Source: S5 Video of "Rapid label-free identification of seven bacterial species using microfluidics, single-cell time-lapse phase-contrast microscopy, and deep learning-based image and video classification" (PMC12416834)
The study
The authors take phase-contrast time-lapses of bacteria of seven species in the narrow traps of a microfluidic chip ("mother machine") and train neural networks to name the species from these images alone. They also test how much image resolution the networks need.

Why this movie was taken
It is one of seven, one per species, showing the image reductions used in the resolution tests. The species is Enterococcus faecalis (the strain listed is ATCC 51299), a coccus, in Mueller-Hinton medium. All 28 strips are the same trap at the same moment, downsampled (Lánczos) from left to right; the number above each is its width in pixels, 52 to 3. There is no fluorescence: colours are the Viridis map of grey phase-contrast values (purple dark, yellow bright). A trap is about 1.5 µm wide and holds a single column of cells. A physical stop, at the top of the trap, holds cells back but lets fluid pass. Images were taken every 2 min; the movie has 35 frames, with no clock or scale bar.

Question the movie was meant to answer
What can be seen of the cells and their behaviour over time at each resolution?

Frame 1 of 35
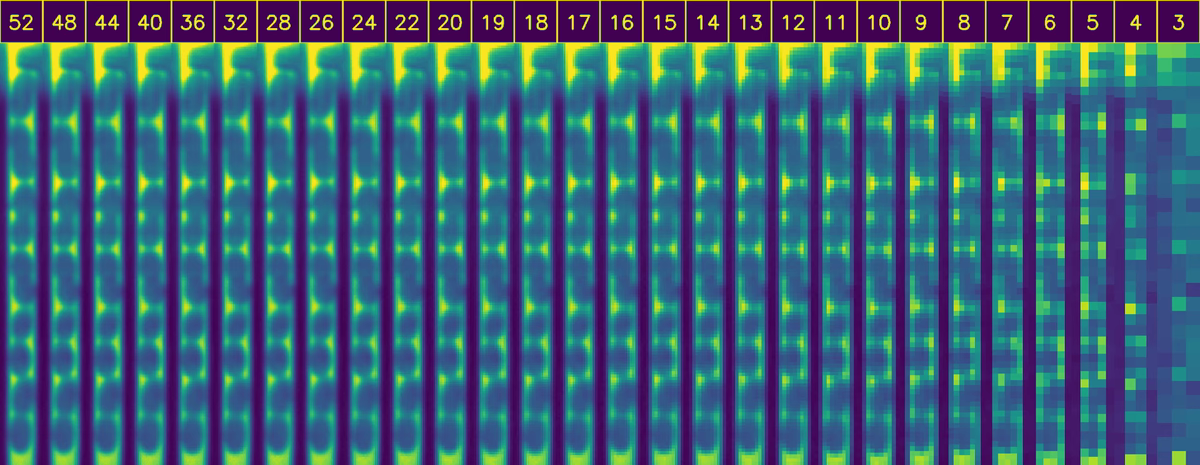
The system is a single-file column of *Enterococcus faecalis*, walled in on both sides and held by a stop that blocks cells but lets medium pass. Enterococci are ovococci: from other work, new wall is made at midcell and pushed outward as the cell elongates (PMC10107303), and the hydrolase AtlA then splits the septum, leaving pairs or short chains (PMC5542707). In such a trap, growth should push cells away from the stop toward the open end. The experiment asks how much of this shape and division cycle survives as pixels are removed.

At the start the column is packed and its cells are at different cycle stages. Dense cytoplasm appears dark in phase contrast, and the bright wedges between bodies are probably medium-filled corners where rounded poles curve away from the wall. Some bodies are nearly round, probably recent daughters; others are almost twice as long, as expected before division. One long body in the upper half has a bright notch on one flank but no full bright band across it, suggesting an unfinished constriction or a still-attached pair. Growth cannot be judged from one frame.

Cell outlines and this notch persist to roughly 10 pixels; by 5 only coarse junctions remain, and at 3 individual cells are lost.

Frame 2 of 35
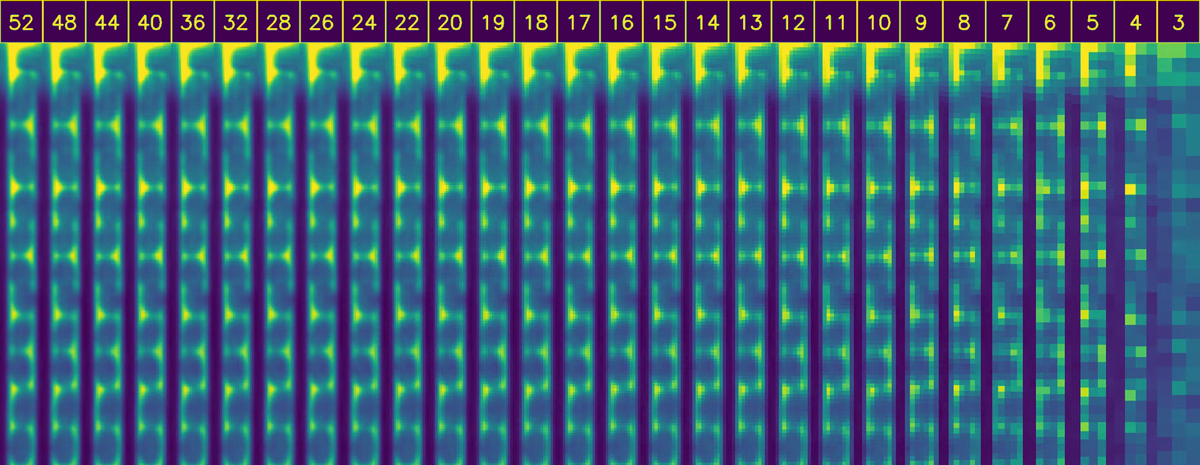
The cells are growing along the whole column, and because the stop blocks one end, each cell's added length pushes everything below it toward the open end. Over these 2 min the stop itself stays put. The first junction below it shifts only slightly, and the shift increases down the trap to more than three times as much near the bottom, where the bright gap below the last cell nearly moves out of view. Medium flow or drift would move all junctions by about the same amount, so this gradient points to growth. The column lengthens by roughly 3.5%, which, if sustained, would mean doubling in about 40 min, though one interval is a rough basis and cells re-seating in the trap could add to it.

No cell visibly divides. The same junctions persist, and the notched long body still has no complete bright band across it, so its daughters remain joined at least optically. Wall synthesis at midcell probably drives the lengthening, but phase contrast does not show it directly. At 3 pixels this small displacement can hardly be followed.

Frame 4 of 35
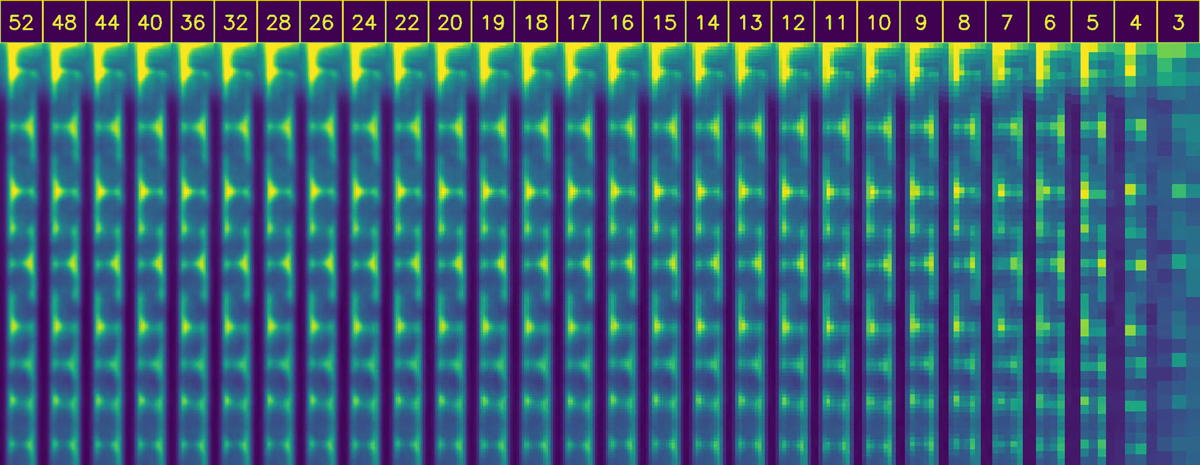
The cells keep growing, somewhat more slowly than in the first interval. The first junction below the stop barely moves, while the lowest traceable one is pushed nearly ten times farther toward the open end. The column lengthens by roughly 5% in 4 min, nearer an hour per doubling than the first 2 min suggested.

The cells are also re-seating. The bright wedges alternate between flanks, suggesting that slightly tilted cells zigzag in a trap a little wider than they are. In the lower column, the wedge below one round cell becomes dimmer and more symmetrical within the first 2 min and stays dimmer. Upper junctions stay bright, so defocus is unlikely; probably advancing neighbours are realigning and closing the medium-filled corner.

No division is visible: the notched body still lacks a complete bright band. At 3 pixels, junction brightness switches as cells cross pixel boundaries, which could be mistaken for cell behaviour.

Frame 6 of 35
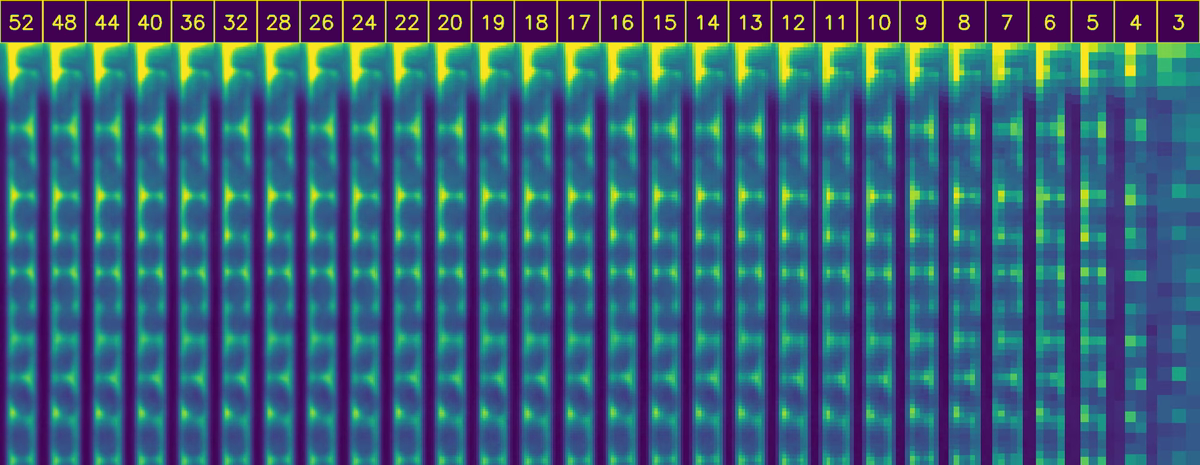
Two cells near the middle of the column are showing clearer signs of division. In the notched body followed since the start, the notch has brightened and a dim band now reaches toward the opposite flank. The daughters are probably becoming distinct there, although they stay in contact and the band is fainter than at older junctions. The next long body down has lengthened by about 7% in 4 min and, late in the interval, shows faint paired indentations near its middle. This is probably an early constriction, where septal wall synthesis would be expected. But the bright wedges at both its ends dim and even out at the same time, so the cell may also have straightened and exposed an existing waist.

Growth is shared along the column but somewhat uneven. The notched and waisted bodies gain 6–7%, while the rounder cells below gain about 3–4%, so they are carried outward more than they lengthen. The whole column gains nearly 5%, as before. At 5 pixels or fewer, the faint waist cannot be reliably identified.

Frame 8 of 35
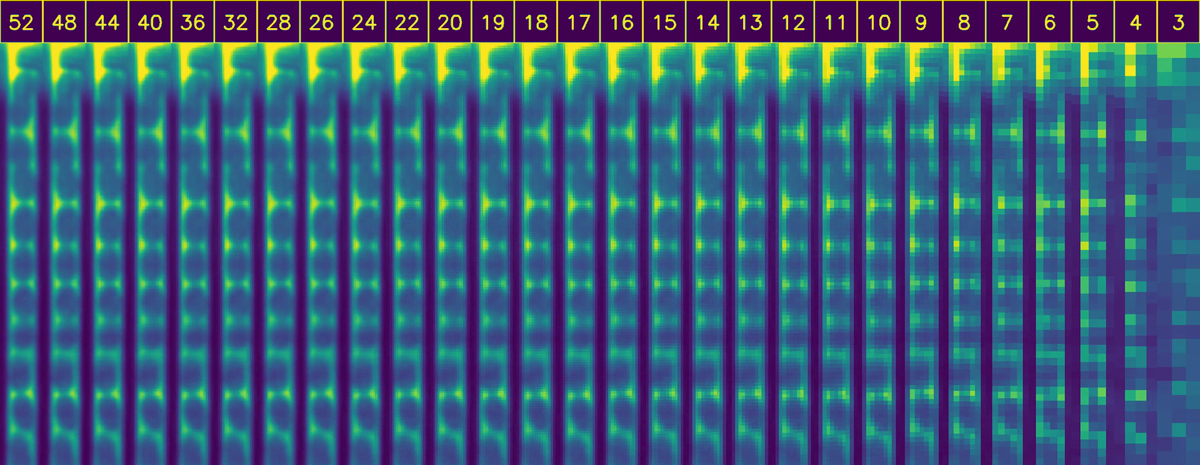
The dividing cells are progressing while growth spreads along the column. The junctions' displacement rises steadily from the one nearest the stop to more than four times as much near the open end, where one junction has been pushed out of view. The column gains roughly 5% in 4 min, again about an hour per doubling. One of the rounder lower cells lengthens by about 6%; the next hardly does, but the junction below it is slanted, so that cell is probably tilting rather than failing to grow.

In the notched body, the band across the notch resembles an established junction, so the daughters are probably separate or nearly so. They remain in contact, and phase contrast cannot show whether hydrolases have split the wall. In the long body below, the paired indentations turn into a dim band that crosses the cell at the same midcell position, which favours true constriction over straightening. The band is still fainter than the junctions around it, consistent with an incomplete septum.

The topmost long body also lengthens but shows only a weak flank indentation.

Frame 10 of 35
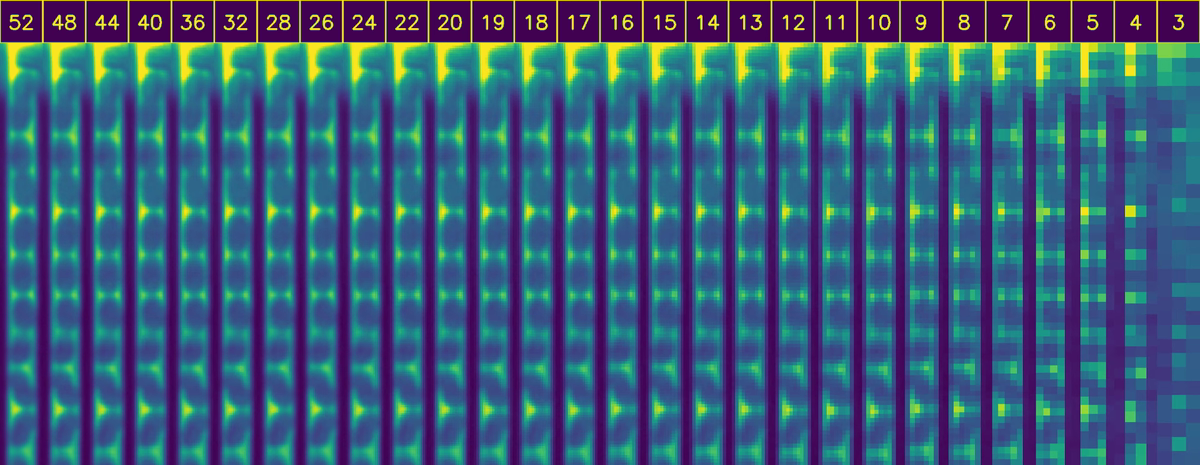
Continued growth pushes on the crowded lower column, and one round cell there tips over between its neighbours. For the first 2 min this cell stays fairly upright. In the next 2 min the corner above it opens on one flank and the corner below on the other, so its axis now lies diagonally, and the cell below leans the opposite way. The tipped cell barely lengthens along the trap, so the change is re-seating rather than division. Compression from the cells above is the probable cause, since a diagonal fits slightly more cell into the same trap length.

Elsewhere, growth remains steady: the column lengthens by about 5% in 4 min, again roughly an hour per doubling. The topmost long body gains about 6%, yet its indentation stays much stronger on one flank.

The notched body's daughters both lengthen, and the band between them persists, supporting their division. The dim band across the waisted body also persists at midcell but brightens little, so its septum is probably still being completed. At 3 pixels, the tilt is lost.

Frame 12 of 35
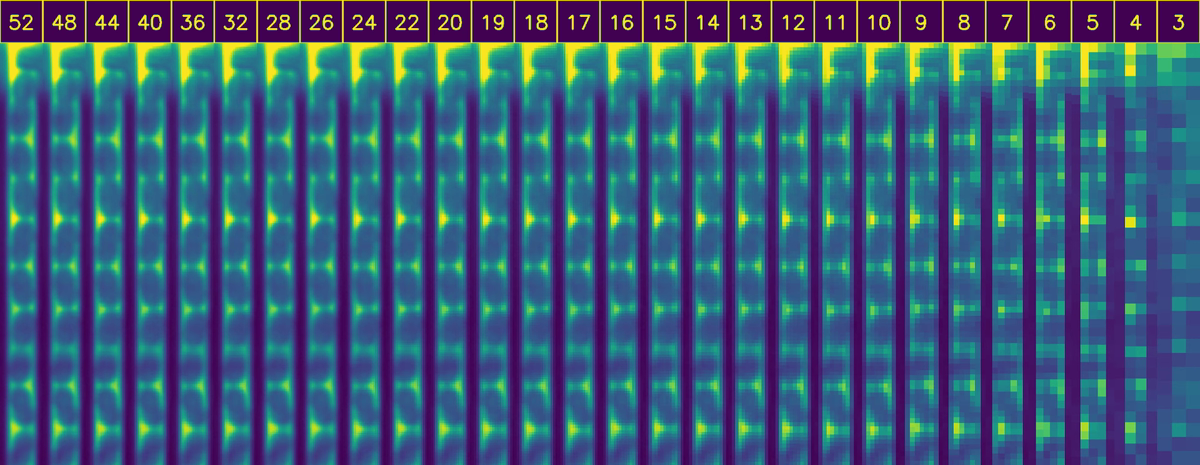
The topmost long body is now probably constricting. Its indentation, mostly confined to one flank until now, gains a clear partner on the opposite flank by the end of the interval. No bright band joins them, so its halves are probably still connected, as expected while a septum grows inward. The cell against the stop gains faint paired marks of its own, probably an early constriction.

Just below the topmost long body, the notched body's daughters swing relative to each other. The wedge between them shifts toward one flank while the one below the lower daughter opens on the other, so this cell is tilting under crowding. That pivoting supports a finished septum and a loosened link, though phase contrast cannot exclude a remaining wall hinge.

Growth stays steady: junction displacement rises down the trap and the column gains nearly 6%, pushing the lowest junction out of view. The earlier tilted cell remains diagonal and gains only about 4% along the trap. The waisted body lengthens by about 5% and keeps its dim, even band, still fainter than the junctions around it. The topmost body's new paired indentation is not reliably visible at 5 pixels or fewer.

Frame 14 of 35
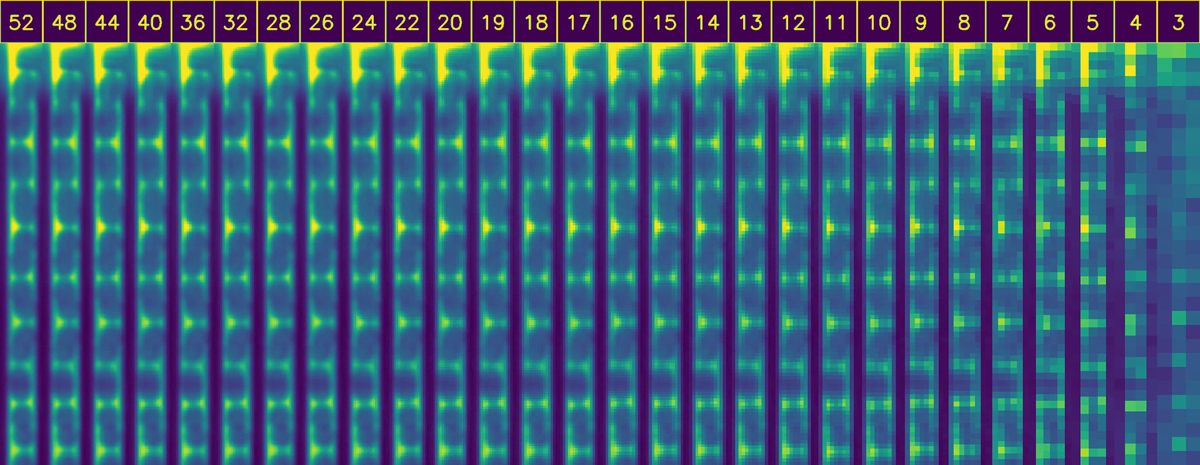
The tilted round cell near the open end swings back upright, so its diagonal seating was reversible. The one-sided wedge above it evens out between flanks within the first 2 min and stays even, while the corner below it shrinks. Its extent along the trap grows by nearly a tenth in 4 min, more than its neighbours gain, so righting probably adds to growth.

Just above it, the waisted body has probably finished its septum: the dim band across its middle brightens over the first 2 min and is now as bright and even as an ordinary junction. Whether the shared wall has been split is hidden.

Growth continues: the column lengthens by nearly 6%, with displacement again rising down the trap. The notched body's daughters both lengthen, but the one-sided wedge below the lower daughter persists, so that cell stays tilted. The topmost long body's paired marks brighten and are joined by a dim band, and those of the cell against the stop become slightly clearer, so both septa are probably still growing inward. The righting is still readable near 10 pixels but not at 3.

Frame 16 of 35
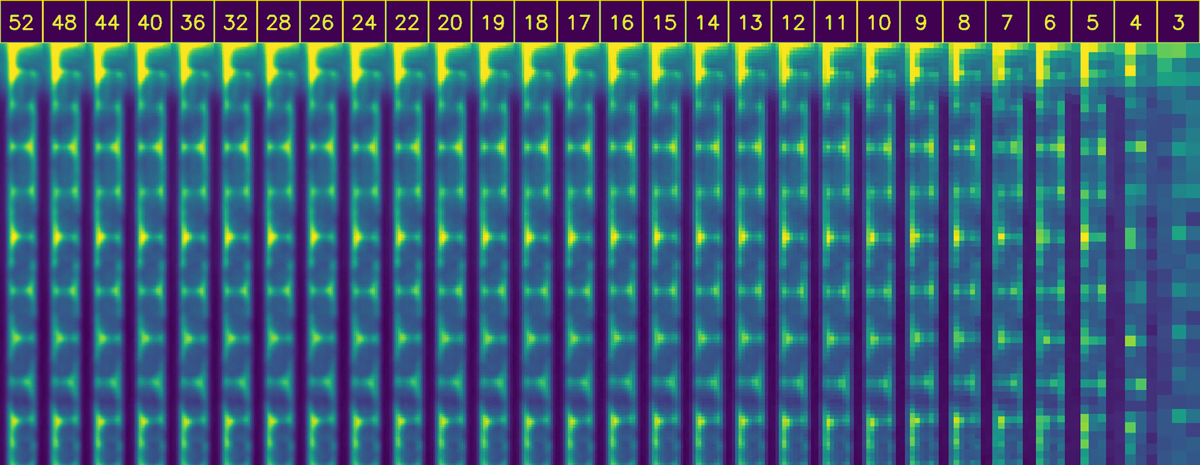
Crowding tips the waisted body's lower daughter, a short, dense cell near the open end. In the last 2 min the corner above it, at the new septum, opens on one flank and the one below it on the other, so the cell lies diagonally, with almost no net lengthening along the trap. Its upper sister gains only about 2%. A wedge opening at the band between them suggests that the two halves can now move separately, supporting a finished septum.

Higher up, growth is nearly uniform: the cell against the stop, the topmost long body and the notched body's daughters all gain about 6–7% in 4 min, and the column gains 5–6%. The shortfall lies among the tilting lower cells, where tilt shortens a cell's apparent length, so it need not mean slower growth.

Division also advances near the stop. The topmost long body's midcell band brightens toward that of a junction, so its septum is probably nearly complete, and the stop cell's paired marks sharpen. The notched body's upper daughter begins to show faint marks near midcell. At 3 pixels, neither marks nor tilt can be read.

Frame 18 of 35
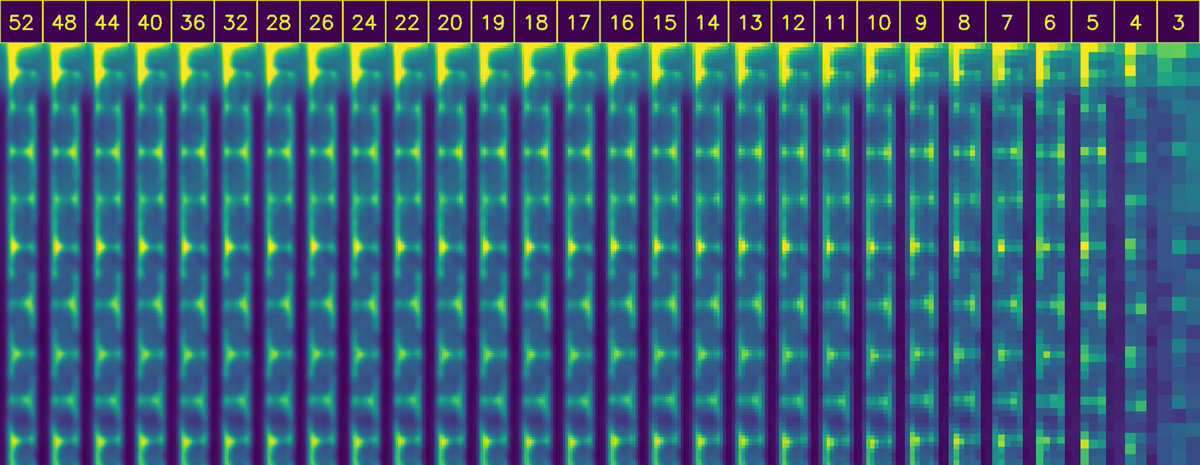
The crowded column buckles further into a zigzag while its cells keep growing. In the first 2 min the wedge between the notched body's daughters goes from nearly even to strongly one-sided and stays so, while the wedge above the upper daughter remains on the opposite flank. This daughter now lies diagonally. Its bright margin also switches flanks near midcell, so the upper half leans on one wall and the lower half on the other. The halves may be starting to bend at an early constriction, but a rigid tilted body could look similar. No bright band crosses its middle, so no new division is visible there.

Growth remains steady and nearly uniform: almost every cell gains 5–7% in 4 min, the column gains nearly 6%, and displacement again rises down the trap. The topmost long body's midcell band hardly changes and is close to an ordinary junction in brightness. The waisted body's lower daughter remains tilted but lengthens again.

The wedge's side can be read to about 5 pixels, but the faint midcell marks are lost sooner.

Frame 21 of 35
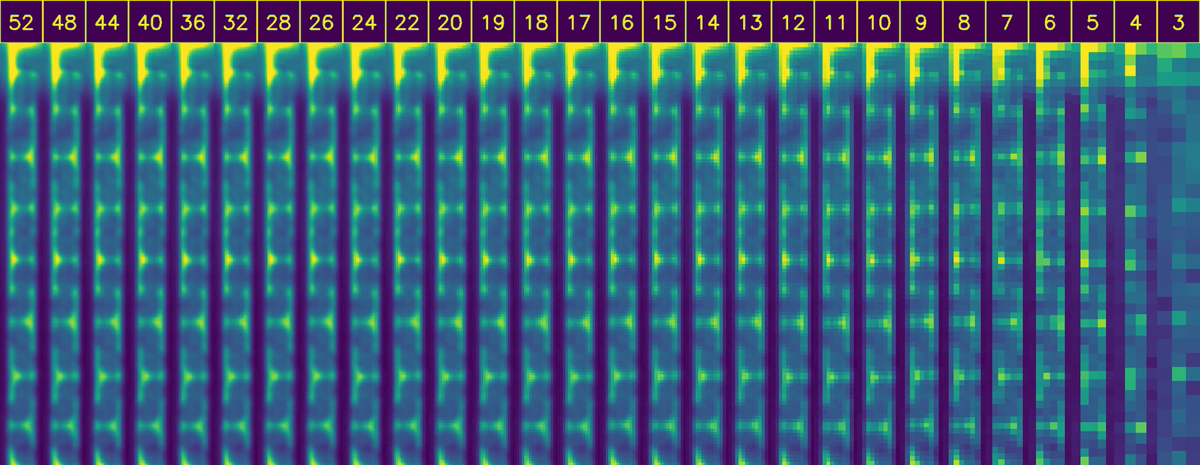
The topmost long body has now divided, and its daughters probably begin the next round at once. The band between its halves has become as bright as the junction below them. By the end of the interval both daughters carry weak marks near midcell, consistent with early constrictions, though they are faint and need the next frames to confirm them. Early marks would suit ovococci: in pneumococcus, rings for the next division move out from the old septum while it is still in use (PMC6386697).

In the notched body's upper daughter, the marks near midcell become a clear pair of notches as it lengthens by about 9%, but no bright band joins them, so its septum is probably still incomplete.

Growth continues at much the same pace: the column gains nearly 8% in 6 min, somewhat under an hour per doubling, and displacement rises down the trap. The waisted body's short dense lower daughter has been pushed partly out of view.

The lower wedges keep alternating sides, and the junction between the topmost body's daughters becomes slightly one-sided. The faint marks are lost in the coarsest strips, while the wedges survive.

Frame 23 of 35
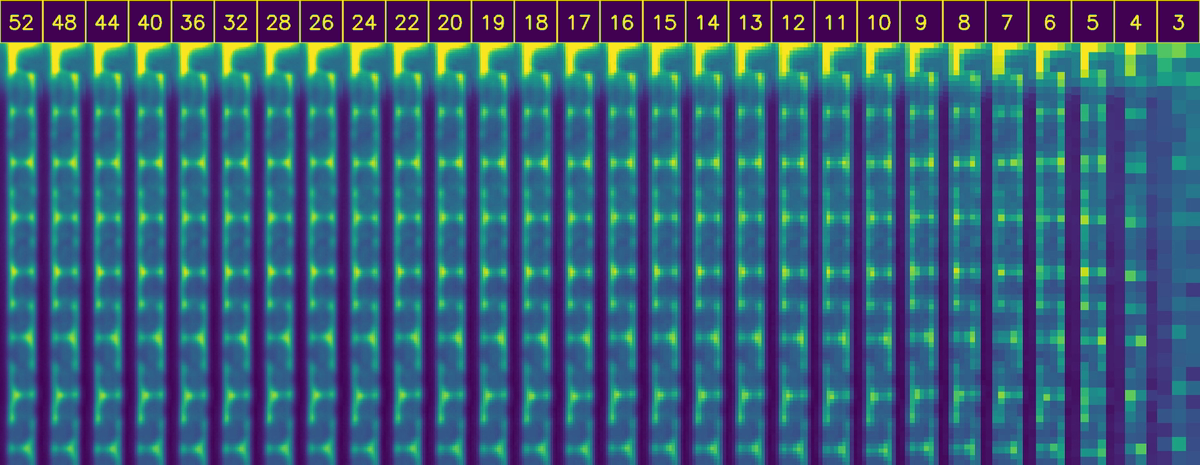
The upper column is straightening, while the topmost long body's daughters enter their next division. The upper daughter's paired midcell marks brighten and persist as it lengthens by about 6%, so they now look like a real early constriction. The lower daughter, gaining about the same, shows a similar but fainter pair. Near-synchrony would suit sisters born together, but straightening may also make a waist easier to see.

The one-sided wedge above the upper daughter becomes nearly even, and the one below the lower daughter loses some of its asymmetry. The zigzag persists mainly in the lower cells. In the last 2 min, bright corners also open beside the stop, probably as the top cell re-seats; the band across that cell's middle is now distinct, so it too is probably close to finishing a septum.

The notched body's upper daughter gains about 6% and its notches become brighter and more even, but no strong band joins them. Growth is steady: the column gains about 6%, with displacement increasing down the trap. The sisters' faint marks disappear in the coarsest strips.

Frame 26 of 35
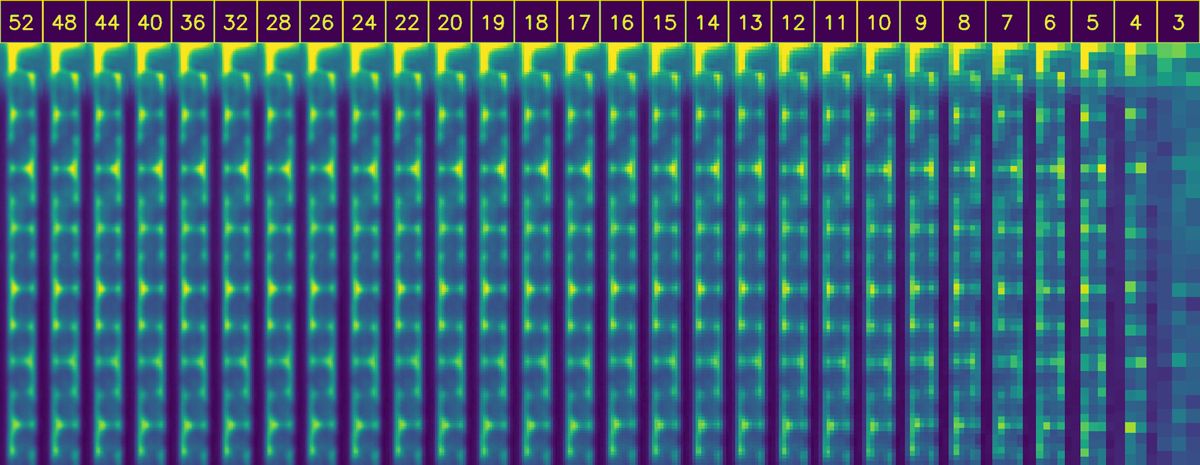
The notched body's upper daughter is probably close to completing its own septum. Its notches brighten steadily over these 6 min and a dim band now links them, much as in its parent earlier. It lengthens by about 10%. Phase contrast cannot show whether the halves' walls have split. Its sister below, gaining about 11%, shows more even paired notches, probably its own early constriction.

In the last 2 min the lower half of the cell against the stop tilts. The band at that cell's middle opens on one flank and the wedge below the lower half turns one-sided on the other, so the upper column's straightening was only temporary. Bending there suggests a narrow, flexible link, although crowding could also tilt an undivided cell. This half now shows marks on both flanks near its own middle, possibly an early constriction.

The topmost body's daughters lengthen by roughly 9–11% and keep their midcell marks, with little change in brightness between the flanks. The column gains about 9% in 6 min, its usual pace. The new tilt survives to about 5 pixels; the faint marks do not.

